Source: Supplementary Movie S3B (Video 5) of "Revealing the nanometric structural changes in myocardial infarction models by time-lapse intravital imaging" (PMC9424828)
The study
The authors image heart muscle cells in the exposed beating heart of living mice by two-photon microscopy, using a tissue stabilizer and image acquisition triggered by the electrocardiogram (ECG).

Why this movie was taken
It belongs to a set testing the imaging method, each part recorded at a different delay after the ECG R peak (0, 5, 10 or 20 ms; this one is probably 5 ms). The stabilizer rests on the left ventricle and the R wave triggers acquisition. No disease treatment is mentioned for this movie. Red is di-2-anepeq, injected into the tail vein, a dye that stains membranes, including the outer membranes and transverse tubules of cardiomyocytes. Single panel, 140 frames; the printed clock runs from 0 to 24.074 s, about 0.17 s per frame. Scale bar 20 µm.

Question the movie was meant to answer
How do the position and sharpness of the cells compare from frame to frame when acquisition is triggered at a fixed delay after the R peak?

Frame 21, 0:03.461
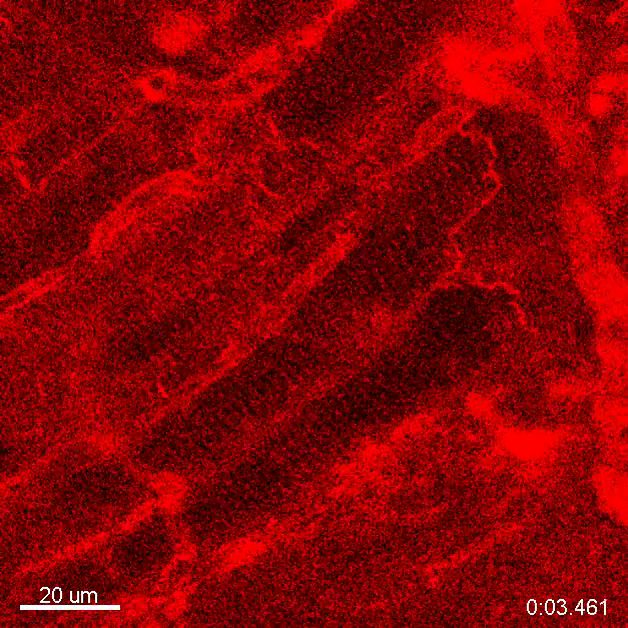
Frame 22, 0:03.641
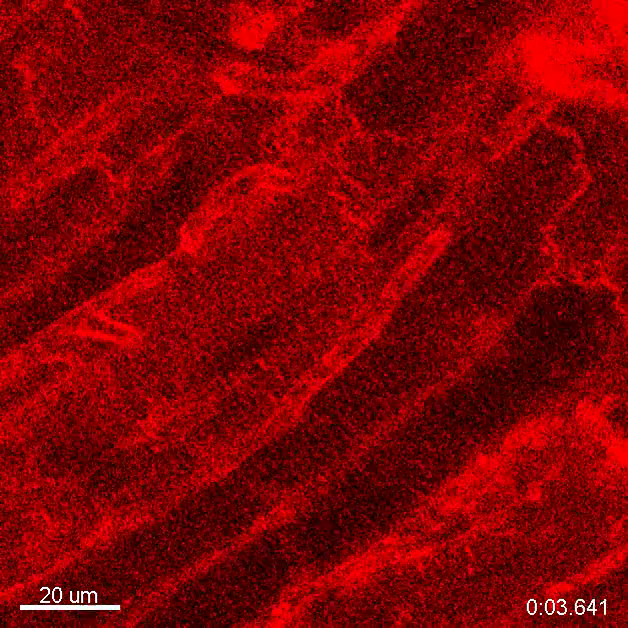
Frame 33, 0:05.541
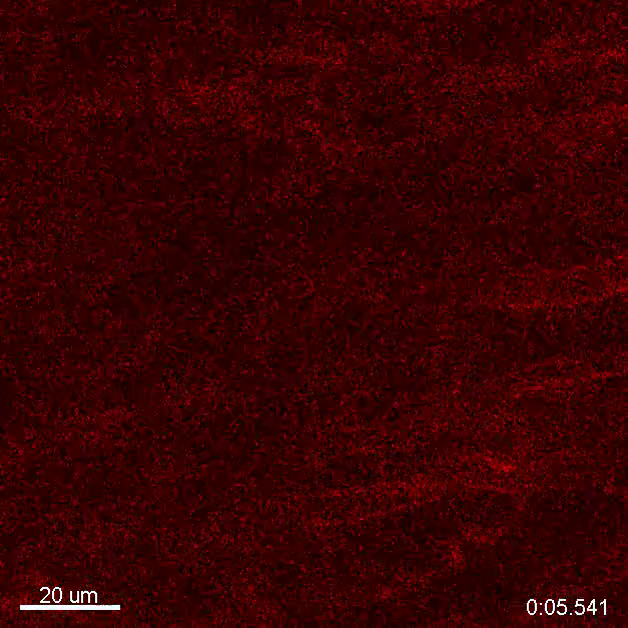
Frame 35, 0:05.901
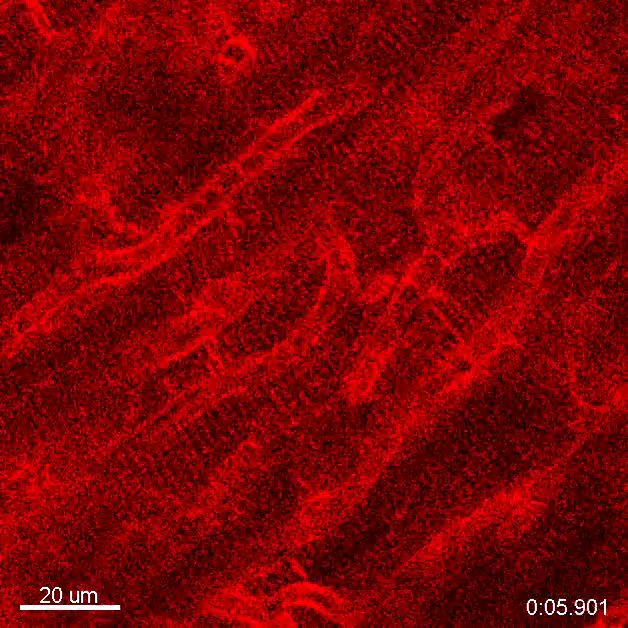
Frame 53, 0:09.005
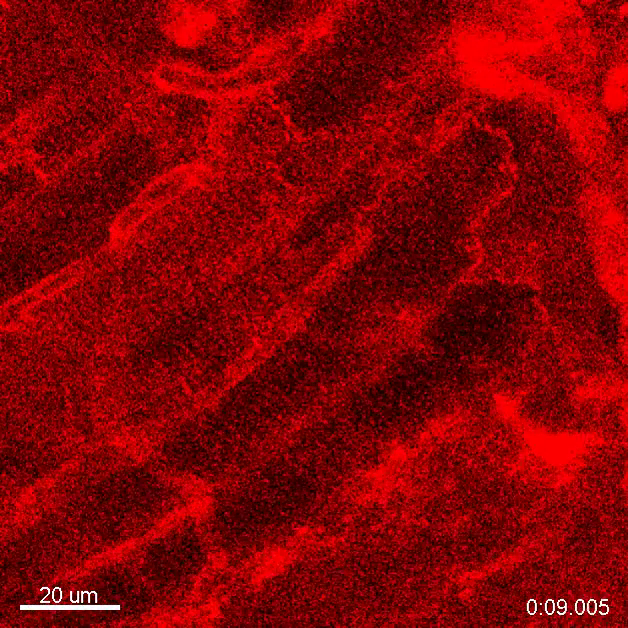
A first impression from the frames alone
The three-beat swing slips by one beat in each roughly 5 s episode, as if breathing at about 119 per minute were sampled out of step with the heart. Seen: the frames in which the disc stands outward are 16, 19, 22, 25, 28, 31; then 42 to 60; 74 to 89; 103 to 118; 129 to 138, always every third frame. Modulo 3 these groups are 1, 0, 2, 1, 0, so the outward beat moves one beat earlier in the triplet after every blackout and never the other way. The last outward frames before each blackout are 31, 60, 89 and 118, exactly 29 frames apart. Inference: one continuous oscillator of about 2.9 frames (42 cycles from 2.61 to 23.73 s, about 0.503 s each) fits this and would be close to a ventilator set to 120 per minute. Its slip against three heartbeats would take about 29 beats, or 5 s, the same as the blackout interval. This was not in the notes and weakens their view that the slow disturbance is unrelated to ordinary breathing. Pure aliasing still does not explain why flattened, dark and dim frames are consecutive. A mixed explanation is possible: once per slip, inflation meets contraction at a phase that briefly frees the wall from the stabilizer. A reset of breathing by each disturbance could mimic the slip, and there are only four transitions.

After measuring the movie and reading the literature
Ventilator breathing leaks into heartbeat-timed heart movies
In all four opened movies timed to the mouse's heartbeat, the heart muscle still shifts by roughly 20 micrometres at about 120 times a minute, the stated ventilator rate, and because a breath is nearly but not exactly three heartbeats long the displaced beat drifts through the triplet; the blackouts every 5 s or so appear to be a separate event.

The first reader noticed that every third heartbeat-triggered image shows the muscle displaced, and that the displaced beat moves one place earlier after each blackout. Tracking the whole field confirms it: five of five handovers go the same way. The swing is about 9 micrometres either side, although the paper describes triggered images as free of significant shifting.

What remains untested is the cause: there is no airway-pressure record, and no movie changes the ventilator rate. The supplement, which the reader had not seen, states 120 breaths per minute. The main movie gives 119.9 from one uninterrupted oscillation, and locking to exactly three beats fits almost nothing.

The other triggered movies supply a natural experiment, since heart rate differs. In four of four, at 346, 346, 370 and 359 beats per minute, the fitted rates are 119.4 to 119.9. One shared rate in real time fits far better than one shared rate per beat. Where three beats outlast a breath the displaced beat moves earlier; in Video6, where they are shorter, it moves later; in Video7, where they match, it stays in one class for 140 frames. Phase carries through the blackouts to within 0.04 cycle in 21 of 21 episodes. Two results went the other way. Short free-phase fits drift towards a three-beat lock, which simulated data also do in the slipping movies, and with a simple sinusoid Video7 cannot reject a lock or reset. Adding a harmonic favours continuous phase in all four.

The second idea, that blackouts are the beat between breathing and heart rate, is probably wrong, but the decisive evidence is one movie of four. Video7 has essentially no slip, yet blackouts come at 5.2, 4.7 and 4.4 s. In the other three the slip time happens to lie near the blackout spacing. Over 15 intervals the mean is 4.9 s, and onset phases scatter. Occasional breaths by the animal itself are the likeliest source, because the paper's ECG traces contain isolated muscle-like bursts with smaller R waves. That is inference: those traces are not tied to these movies.

Respiratory aliasing is known from ventilated rats in fMRI (PMC6230988), and heart microscopy already sorts by both cardiac and respiratory phase (PMC6079295, PMC4428079). What is left is a clear, ordinary caution: ECG triggering fixes the phase of the heart and leaves the phase of the breath free.

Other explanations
1. Blackouts arise once per slip when inflation meets contraction (first reader's mixed model), about 6 %. For: slip time is close to blackout spacing in 3 of 4 movies. Against: Video7 blacks out 4 times without slip; onset phases scatter.
2. Breathing phase reset by each blackout, about 2 %. For: with one harmonic, Video7 prefers reset (546 or 543 against 569 on the coarse grid of; in a check's finer grid it is a tie, 545.3 continuous, 545.7 reset), and exact lock scores best there (541). Against: with two harmonics continuous phase wins in 4 of 4 movies, by 33, 56, 70 and 59 BIC; Video6 hands over in clear frames before a blackout (about 14-20).
3. Intrinsic three-beat heart rhythm or alternans, below 1 %. Against: 1/3 lock gives R2 0.01-0.03 in 3 of 4 movies; Video7 (0.95) cannot separate it, since three beats equal one breath there.
4. Trigger errors or skipped image windows, below 1 % for the swing: present in Fig S2, but the printed clock here is even.
5. Blackouts from ventilator sigh, table or operator movement, about 25 %: spacing of 4.35-5.89 s argues against a fixed timer; not excluded.

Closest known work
Nearest, PMC6230988 (opened in passages): breathing aliased by slow sampling in ventilated rats, tested by changing sampling interval and ventilator rate; smaller with a muscle relaxant. Same principle; differs in being fMRI with a fixed sampling clock.
PMC6079295 (opened in passages): two-photon mouse heart with stabilizer, ventilator at 95/min, images sorted by cardiac and respiratory phase. Same motion source; not sampled once per beat.
PMC4428079 (opened in passages): review, respiratory motion adds to cardiac motion despite a stabilizer, double gating needed. Same conclusion.
Abstract openings only: PMC6803816, PMC6207786, PMC7010807, PMC11367956, PMC5269405.
LEFT AS NEW: only the demonstration that in heartbeat-triggered microscopy the heartbeat is the sampling clock, so the slip reverses or stops with heart rate. Five searches found no report of it; that is a limited search.

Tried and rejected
Mean brightness as breathing signal: weak. Single-template tracking: failed as the plane changed. First all-pairs script returned nothing, rerun. Per-episode and free-phase fits drift towards 1/3 cycle per frame in the slipping movies; simulation of a continuous oscillator reproduces this in those three (observed 0.339, 0.340, 0.328; simulated ranges 0.337-0.343, 0.340-0.347, 0.327-0.329), so they are biased and not used for the rate. Blackouts as beat note, phase reset, heart lock, other aliases: rejected. Ventilator-phase locking of blackouts: not found.

